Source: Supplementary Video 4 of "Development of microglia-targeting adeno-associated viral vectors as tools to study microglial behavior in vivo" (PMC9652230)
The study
The authors build AAV vectors intended to express genes in mouse microglia, using a 1.7-kb Iba1 promoter region plus target sites for the microRNAs miR-9 and miR-129-2-3p, and test them in several brain regions.

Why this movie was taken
It is part of the live imaging of microglial shape in acute cerebellar slices. The vector, carrying GFP, was injected into the mouse cerebellum 7-12 days earlier. Spinning-disk confocal images were taken in the granule cell layer at room temperature. The single greyscale channel is GFP, which marks the shape of the labelled cells, treated in the paper as microglia; it is not a calcium sensor. ATP (100 µM) was bath-applied for 3 min during the recording. This is a larger field of view of the cell in the upper panel of Fig. 6b. GFP images in this study were acquired every 2-6 s; the exact interval here is not given. Playback is 100 times faster than real time. No scale bar is visible in the first and last frames.

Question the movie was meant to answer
How do the labelled cells and their processes behave over time, before and after ATP is applied?

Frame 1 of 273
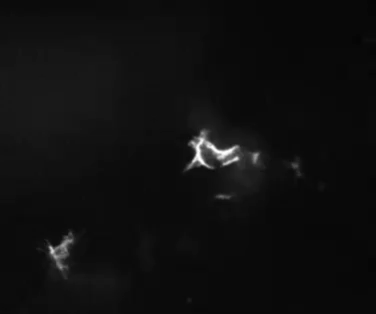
Microglia, the brain's resident immune cells, are being filmed among the densely packed neurons of the cerebellar granule cell layer, and only the few that express the vector's GFP are visible. In other work, microglia keep a fairly fixed cell body while actin-driven processes extend and retract, sampling synapses and neighbouring cells. ATP leaking from damaged cells is broken down to ADP, which acts on P2Y12 receptors and draws processes toward the source. Here ATP will be bath-applied, reaching the cells from all sides rather than from one point, so the experiment asks whether the processes extend, retract or change their motility when the signal gives little direction.

At this moment the central cell is branched, with thick, curved processes that fork and end in short, ruffled tips. They bend around unlabelled spaces, probably because granule cells or glomeruli block a straight path. Isolated pieces beside it are probably branches crossing the thin optical section, though some could belong to another cell. A second, smaller labelled cell or process cluster bears fine, filament-like protrusions, as expected of surveying microglia. Neither shows an obvious rounded cell body in this plane. A single frame cannot show motility, so this is the starting shape, presumably before ATP.

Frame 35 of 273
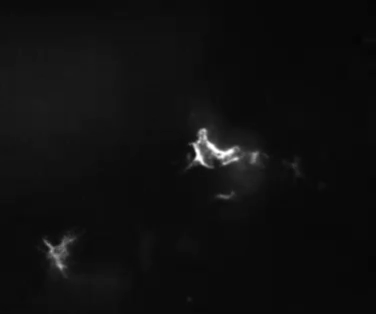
Both microglia are remodelling their process tips while their thick branches stay put, which is what surveillance looks like. In the central cell, the ruffled side branch near the upper fork collapses, puts out a thin projection, then curls and shortens, while the neighbouring tip gathers into a rounded knob. The detached piece below sprouts a small upturned hook that persists, and the second cell lengthens one arm as the opposite arm becomes more diffuse.

Growth at some tips alongside loss at others suggests that each tip controls its actin locally, with polymerisation pushing some out and disassembly or contraction withdrawing others. The stable trunks probably rest on microtubules. Some apparent gains and losses could be tips crossing the optical section, but the stationary trunks argue against whole-tissue drift. Neither cell shows a shared direction or general retraction, so this fits baseline motility, although the frames do not mark when ATP arrives.

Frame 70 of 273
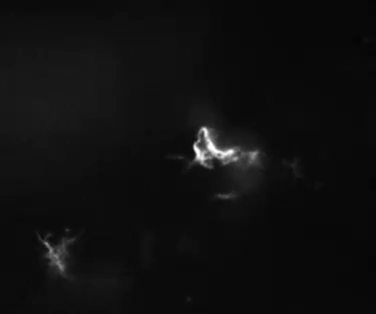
The central microglion is spreading a broad sheet while a thin probe comes into view, and its main branches hold their place. Its rounded upper knob swells, then spreads a faint, ruffled veil to one side. The veil moves down along the branch and thins as the tip narrows, so the knob was probably a reserve of membrane and actin rather than an ending that had stopped. A sheet like this suggests branched, Arp2/3-driven actin.

The thin process on the opposite side first shows past midway as a blurred streak, already most of its visible length, and then sharpens with only a small advance of its tip. It is therefore probably rising into the optical section as much as growing within it. Its thin, unbranched shape suggests bundled filaments, and the dim stretch next to the cell may lie outside the section.

The side branch loses its spike and now arches up to the tip, enclosing an unlabelled space, perhaps a granule cell. The detached piece's hook, earlier described as persistent, flattens away.

The second cell extends one arm and adds short, curled side twigs. Change still goes in several directions without general retraction, so no ATP response can be identified.

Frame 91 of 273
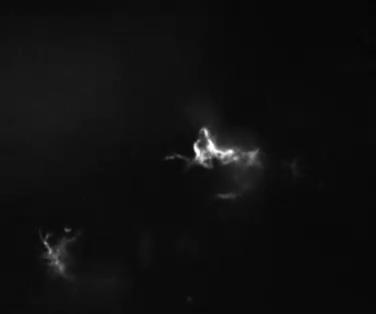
The central microglion is consolidating its thin probe rather than sending it farther out. The process on the side away from the long arm brightens and, about midway through the interval, joins the foot of the arched side branch through a continuous, slightly kinked shaft; it then gains a thicker, brighter end while its tip advances little. The visible link supports the earlier guess that the gap was a stretch outside the optical section. Cytoplasm may be filling the shaft, or the process may have settled into the focal plane; GFP alone cannot separate these.

The veil beside the upper tip has largely gone, so that sheet was transient, whereas the arch and its enclosed space persist. A faint curved strand now reaches from the long arm toward the detached piece below, making it more likely to be this cell's own branch. The strand borders a rounded, blurred glow that may be the cell body lying out of the plane.

The second cell shifts its fine twigs, and a small isolated tip brightens. Remodelling remains local and modest, with no coordinated change attributable to ATP.

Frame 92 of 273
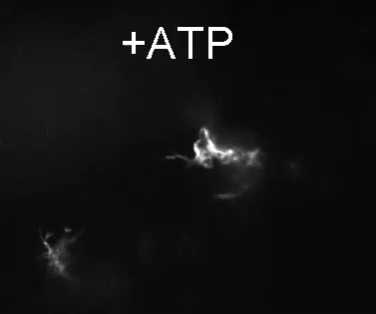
The ATP label now appears, but neither microglion has visibly responded. The central cell keeps its arch, long arm and thin probe, and the second cell keeps its fine twigs. Slight differences in the brightness of the probe's tip and the smallest twigs are too small to count as remodelling over a single frame.

The label settles a question left open earlier: the transient veil, the thin probe and the reshaped side branch all came before the marked application, so they are baseline surveillance without added ATP.

A lag is expected, because the drug must wash into the chamber and diffuse into the slice, where ectonucleotidases convert some of it to ADP and adenosine. Receptors such as P2Y12 can signal within seconds in other work, but actin-driven shape change is slower, and GFP would not report the early signalling. The test now is whether the cells' turnover speeds up above this baseline, and whether the scattered, tip-by-tip growth and loss becomes coordinated across each cell.

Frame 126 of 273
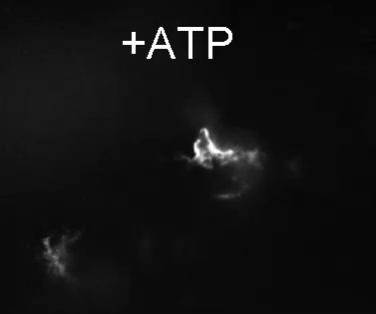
Both microglia lose their finest outer protrusions while keeping their main branches, but neither has sped up since the ATP label appeared. The central cell's probe first brightens into a small knob at its tip, then retracts most of its visible length in roughly eight frames, leaving a faint stub; the arch and inner long arm hold their shape. The second cell's upper twigs thin and draw in, its isolated tip disappears, and its remaining arms end in short, tufted tips.

The share of each cell's signal that changes over a few frames stays at the pre-label level in the second cell and slightly below it in the central one. Any effect of ATP on motility is therefore still to come, or too weak to see.

Withdrawal probably reflects actin disassembly or contraction at the tips, with the thicker branches more firmly supported. Uniform ATP or ADP could activate receptors all around each cell and remove the directional cue that sustains a single probe. Ordinary turnover remains possible, since tips also retracted before ATP. A small focus shift could hide thin processes too, although the crisp arch argues against a large one.

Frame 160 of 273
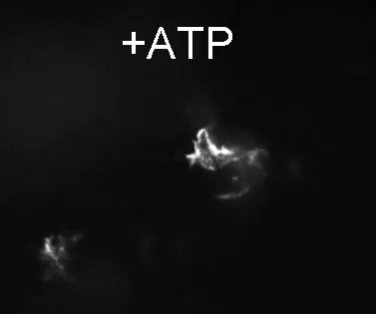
Both microglia have now become more motile, about 40 frames or more after the ATP label appeared. The second cell changes first and abruptly: its GFP gathers into one thick upper arm, its lower arm thins and loses its tufts, and late on a new faint process appears beside that lower arm. The central cell follows more gradually. The probe's thin remnant draws in, then its base thickens into a bright, short-lobed, star-shaped ending; small bumps rise along the inner long arm and a faint spike leaves the arch's tip, while the arch itself persists. By the end of the interval, the share of signal changing over a few frames is roughly twice its pre-label level in both cells.

Retrieved membrane and cytoplasm may be feeding the star-shaped ruffle, with branched actin pushing out several small lobes instead of one long filament. The curved strand below extends toward the long arm, strengthening the case that it belongs to this cell, though a slight focus shift could also reveal it.

The withdrawal noted earlier therefore did not become general collapse. A simultaneous rise in two separate cells is what a bath-applied purinergic signal could produce, and short, multidirectional ruffling would fit a signal without a gradient. Timing alone does not show that ATP caused it.

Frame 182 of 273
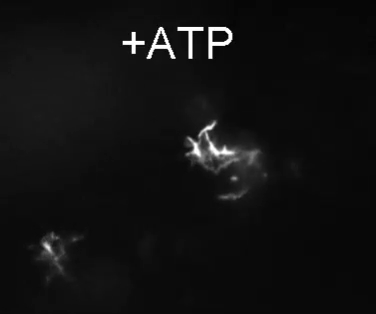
The central microglion has moved from short ruffling to extending a distinct process. The faint spike at the arch's tip lengthens steadily into a bright, slightly kinked projection, so that spike was the start of real outgrowth. Meanwhile the arch's outer limb thins and parts from the side branch, opening the space that had looked stably enclosed. Membrane and actin from that limb may be feeding the new tip, although part of the limb could have left the optical section.

The star-shaped ending reorganises too: one lobe shortens late as the side branch raises a free, forked tip, and a bump on the inner long arm sharpens into a small spike. The second cell builds a thin, curved rim from its bright upper arm around an unlabelled space and regrows fine twigs on several sides.

The earlier withdrawal was therefore reversible, and both cells now turn over at nearly twice their pre-label rate. Growth is uneven and accompanied by local loss, so the cells are not simply extending. Faster remodelling in both is what purinergic stimulation could produce, though nothing here separates it from a coincidental rise.

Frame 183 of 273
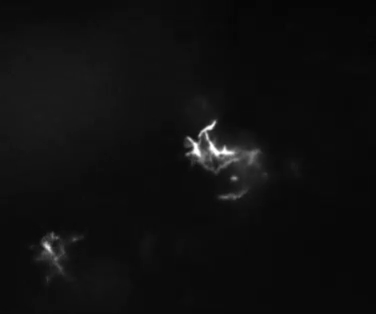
Neither microglion changes shape as the ATP label disappears, so the central cell enters the presumed washout with its new kinked process extended, its side branch forked and the spike on its inner long arm in place. The second cell keeps its twigs, and slight brightness differences at the finest tips are no more than flicker.

Removing ATP from the bath should not end its action at once. Some must still diffuse out of the slice, while ectonucleotidases convert it to ADP and then adenosine, which can act on different receptors. Actin already assembled in the processes also takes time to turn over.

If the label spans the 3-minute application, its 91 frames put images about 2 s apart, so the rise in motility began roughly 80 s or more into the exposure and the new process grew within its last 45 s. That delay could suit a slow purinergic response, but a chance change is not excluded. What happens next is informative: a fall back to the pre-label rate would hint at dependence on ATP, whereas continued fast remodelling would mean that the raised state outlasts the label.

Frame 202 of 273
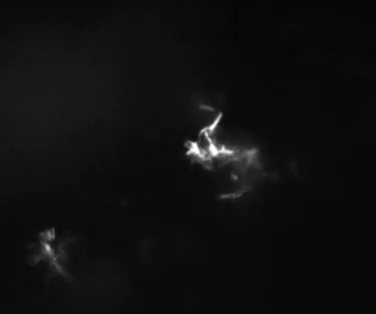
The central microglion keeps extending its new process after the ATP label has gone, so this outgrowth does not stop promptly with the presumed washout. The process straightens as its tip advances steadily, suggesting that actin is still pushing the membrane forward. A faint strand beyond it brightens from about midway, probably a branch rising into the optical section from the haze already there; no link to the tip is visible.

Elsewhere the same cell withdraws. The forked side branch curls into a small loop that shrinks against a compact, lobed knob, while the thin V-shaped strand beneath the inner long arm blurs and shrinks. The second cell loses its outlying twig and gathers its upper loop into a dense tuft, but on its side away from the central cell it pushes out a soft-edged, rounded swelling, probably a bulbous process ending slightly out of the plane. A slight focus change could contribute to the fainter gains and losses.

Growth and loss are thus controlled locally, as in surveillance, but both cells still turn over at close to twice their pre-label rate. Residual ATP or its breakdown products could be sustaining this, or the raised state may simply take time to decay.

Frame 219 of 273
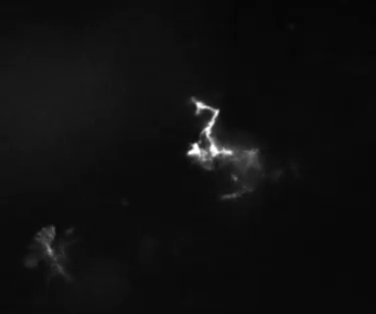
The central microglion now shows one long, sharply bent process where there had seemed to be a straight process and a separate strand. The strand brightens and joins the process before midway through the interval, then its far end thickens into a forked, roughly triangular foot. The apparent tip was therefore probably a bend, so the steady advance noted earlier may partly reflect the process entering the optical section. The forked foot, by contrast, suggests fresh branched-actin growth, and the turn could be a detour around a granule cell.

As this end enlarges, the arch's curved limb thins and the side knob compacts into a smooth wedge. That fits membrane and cytoplasm being redistributed, though GFP cannot trace the transfer. The second cell spreads its tuft into a broader, veil-like ending, carries its rounded swelling farther outward, and a small tip reappears beside the veil.

Both cells are thus expanding some endings after the label has gone, in more than one direction in the second cell, and their turnover stays well above the pre-label level. Delayed purinergic stimulation would fit. The central cell also made a veil before ATP, but at a slower overall rate of change.

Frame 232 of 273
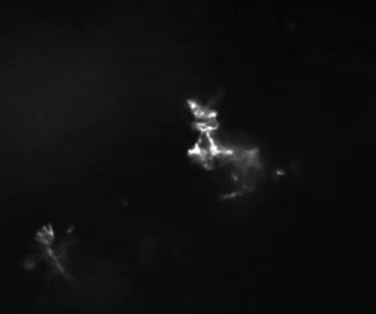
The central microglion is converting its new process from a slender, bent shaft into two facing ruffled sheets, a much faster change than its earlier extension. A faint veil appears beside the middle of the shaft and soon gains a bright rim, while the forked foot fills in and spreads toward it. The shaft between them loses its single outline and splits into thin strands around a narrow unlabelled gap. This looks like a switch from bundled to branched, Arp2/3-driven actin, with membrane spreading sideways rather than forward. The sheets may be flattening around a granule cell or other unlabelled object, but no engulfment is visible.

The base and inner long arm hold firm, and the arch's thinned limb sharpens again, so it had not been lost. A detached tip beyond the long arm also brightens, perhaps entering focus, while the second cell's veil resolves into finger-like ribs.

In cultured microglia, ATP and ADP induce ruffling within minutes. A delayed effect fits, but the smaller veil made before ATP keeps spontaneous ruffling plausible.

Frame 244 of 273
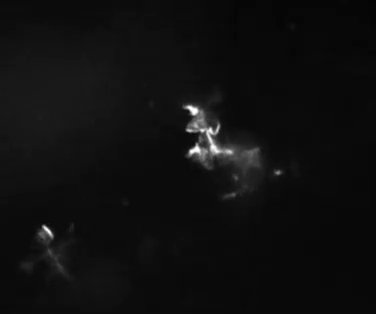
The central microglion is folding its two facing sheets into one lopsided ruffle, so broad spreading has given way to reorganisation. The unlabelled gap between them closes early, which weakens the earlier guess that they were flattening around a granule cell. On one side the membrane fills into a triangular veil with a bright rim. On the other the upper sheet narrows to a ridge and then fades, while the lower one curls up into a thin hook. Meanwhile the far tip gathers into a dense, pointed knob, probably collecting membrane and actin from the shrinking sheet.

In the second cell, the finger-like ribs progressively merge into one bright bar. This is probably a veil folding or tilting upright, since a sheet seen edge-on packs more GFP into a line; bundling of the ribs is an alternative.

Both cells' trunks hold, though the arch's thin limb fades again. The central cell now remodels at more than twice its pre-label rate, about a minute or more after the label ended. The raised motility in both cells fits a lasting purinergic effect, but with two cells and no untreated comparison in this recording, the cause remains unproven.

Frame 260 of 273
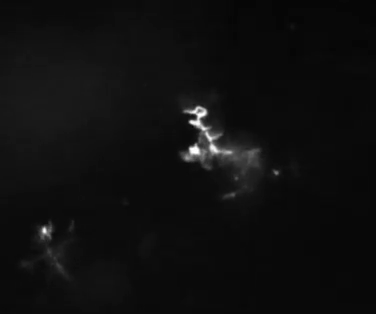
The central microglion is retrieving its ruffle and returning to a slender, jointed process, so the broad sheets lasted only briefly. The triangular veil thins within the first few frames, leaving a small rimmed loop that narrows later, while the hook opposite straightens into a short spike. The far tip first draws out a thin point, then its dense knob opens into a ring around an unlabelled centre. This is probably a cupped or folded ending, such as a macropinocytic or phagocytic cup, though a sheet curling through the optical section would look similar and no closure or uptake is visible.

Near the cell, the side knob rounds up and brightens as a faint veil spreads from its edge, perhaps using retrieved membrane. In the second cell, the bright bar shortens into a compact spot with fine spikes, which favours a folding veil over a lasting bundle of ribs.

Trunks hold in both cells. Retrieval of the sheets is not a return to quiet: the central cell's rate of change is at its highest around now, and the second cell's is still raised. Losing a sheet is therefore part of fast turnover here rather than a sign that the response is ending as ATP clears.

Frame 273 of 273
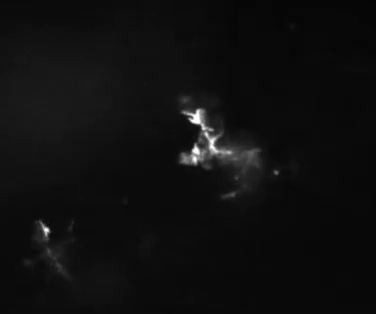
The central microglion is collapsing its ring-shaped far tip into a solid ending. The ring's hole narrows over the first few frames, the ring merges with the small loop below by about midway, and its remaining wall then opens on one side as the whole becomes a dense wedge that keeps its side spike. No separate vesicle is left behind, so a folding ruffle now looks likelier than the macropinocytic or phagocytic cup suggested earlier, though uptake below this resolution cannot be excluded. A blurred patch brightens just beyond this tip, perhaps another ending nearing the optical section.

Nearer the cell, the side knob stretches into a pointed wedge as its veil brightens in patches, and the fork at the base of the process sharpens into a Y. The second cell draws its compact spot into a short, oblique spike.

The recording thus ends with trunks in place and tips still being rebuilt, probably by local actin turnover. Both cells still change at about twice their pre-label rate, some three minutes after the label ended, so the raised motility has not visibly recovered. That is consistent with a delayed, lasting purinergic effect, but two cells without an untreated comparison cannot prove the cause.

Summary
Microglia survey tissue by building and dismantling actin-rich processes from a fairly stationary cell. ATP and its product ADP can redirect this through purinergic receptors such as P2Y12. If the label spans the 3-minute application, frames are about 2 s apart. Before ATP (frames 1-91, about 0-3 min), two GFP-labelled cells remodelled locally; the central one made a transient veil, and a thin probe came into view. During the label (frames 92-182, about 3-6 min), fine protrusions first withdrew in both cells with no rise in overall turnover. From about frame 130, turnover climbed in both: the second cell gathered into a thick arm, and the central cell ruffled close in and extended a new process. After the label (frames 183-273, about 6-9 min), that process spread into paired sheets near frame 232, then folded back to a compact ending, while the second cell pushed out a rounded swelling and its tuft fanned out and condensed. The central cell's inner arm region stays, but its original forked limbs were largely rebuilt. Neither cell visibly migrated.

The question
The movie shows that processes are motile before ATP and clearly more motile afterwards. The share of each cell's signal that changes over ten frames (about 20 s) rises from about 0.10 to 0.17 by the later part of the label and 0.24 at the end in the central cell, and from about 0.14 to 0.25 in the second cell. The rise begins roughly 80-100 s after the label appears and has not recovered some three minutes after it goes. Nearly static parts, such as the piece below the long arm, change little until late, so drift or a general loss of focus does not explain it; the second cell dims late, so its last values are less secure. The study's other ATP recording shows a similar delayed rise, with one cell extending several bulb-tipped processes, whereas one of its recordings without ATP shows no rise. The response here is faster remodelling, with growth and loss together, rather than uniform extension, retraction or directed movement. Because there is no vehicle control and only two cells lie in one optical section, the movie supports but does not prove that ATP is the cause.

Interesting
1. The central cell's slender process became two broad sheets within about 13 frames, then narrowed again (frames 219-260). This could be a switch from bundled to branched actin. The shape change is fairly certain; the mechanism is a guess. Imaging an actin reporter in z-stacks, with and without Arp2/3 inhibition, would test it.

2. Motility rose in both cells only after a lag, the second cell abruptly and the central one gradually, and outlasted the label (frames 130-273). Slow wash-in, conversion to ADP or adenosine, or slow actin remodelling could each set this timing. The rise is well supported, its cause less so. Vehicle controls, more cells, a longer washout, and P2Y12 or adenosine-receptor blockers would separate these.

3. The central cell's new process enlarged as its arch limb thinned and its side knob compacted (frames 202-219), suggesting that branches compete for membrane or actin. Confidence is low, because GFP reports shape rather than transfer, and part of the process entered the optical section. Whole-cell volume imaging with photoactivatable membrane and actin markers could test whether material moves between branches.

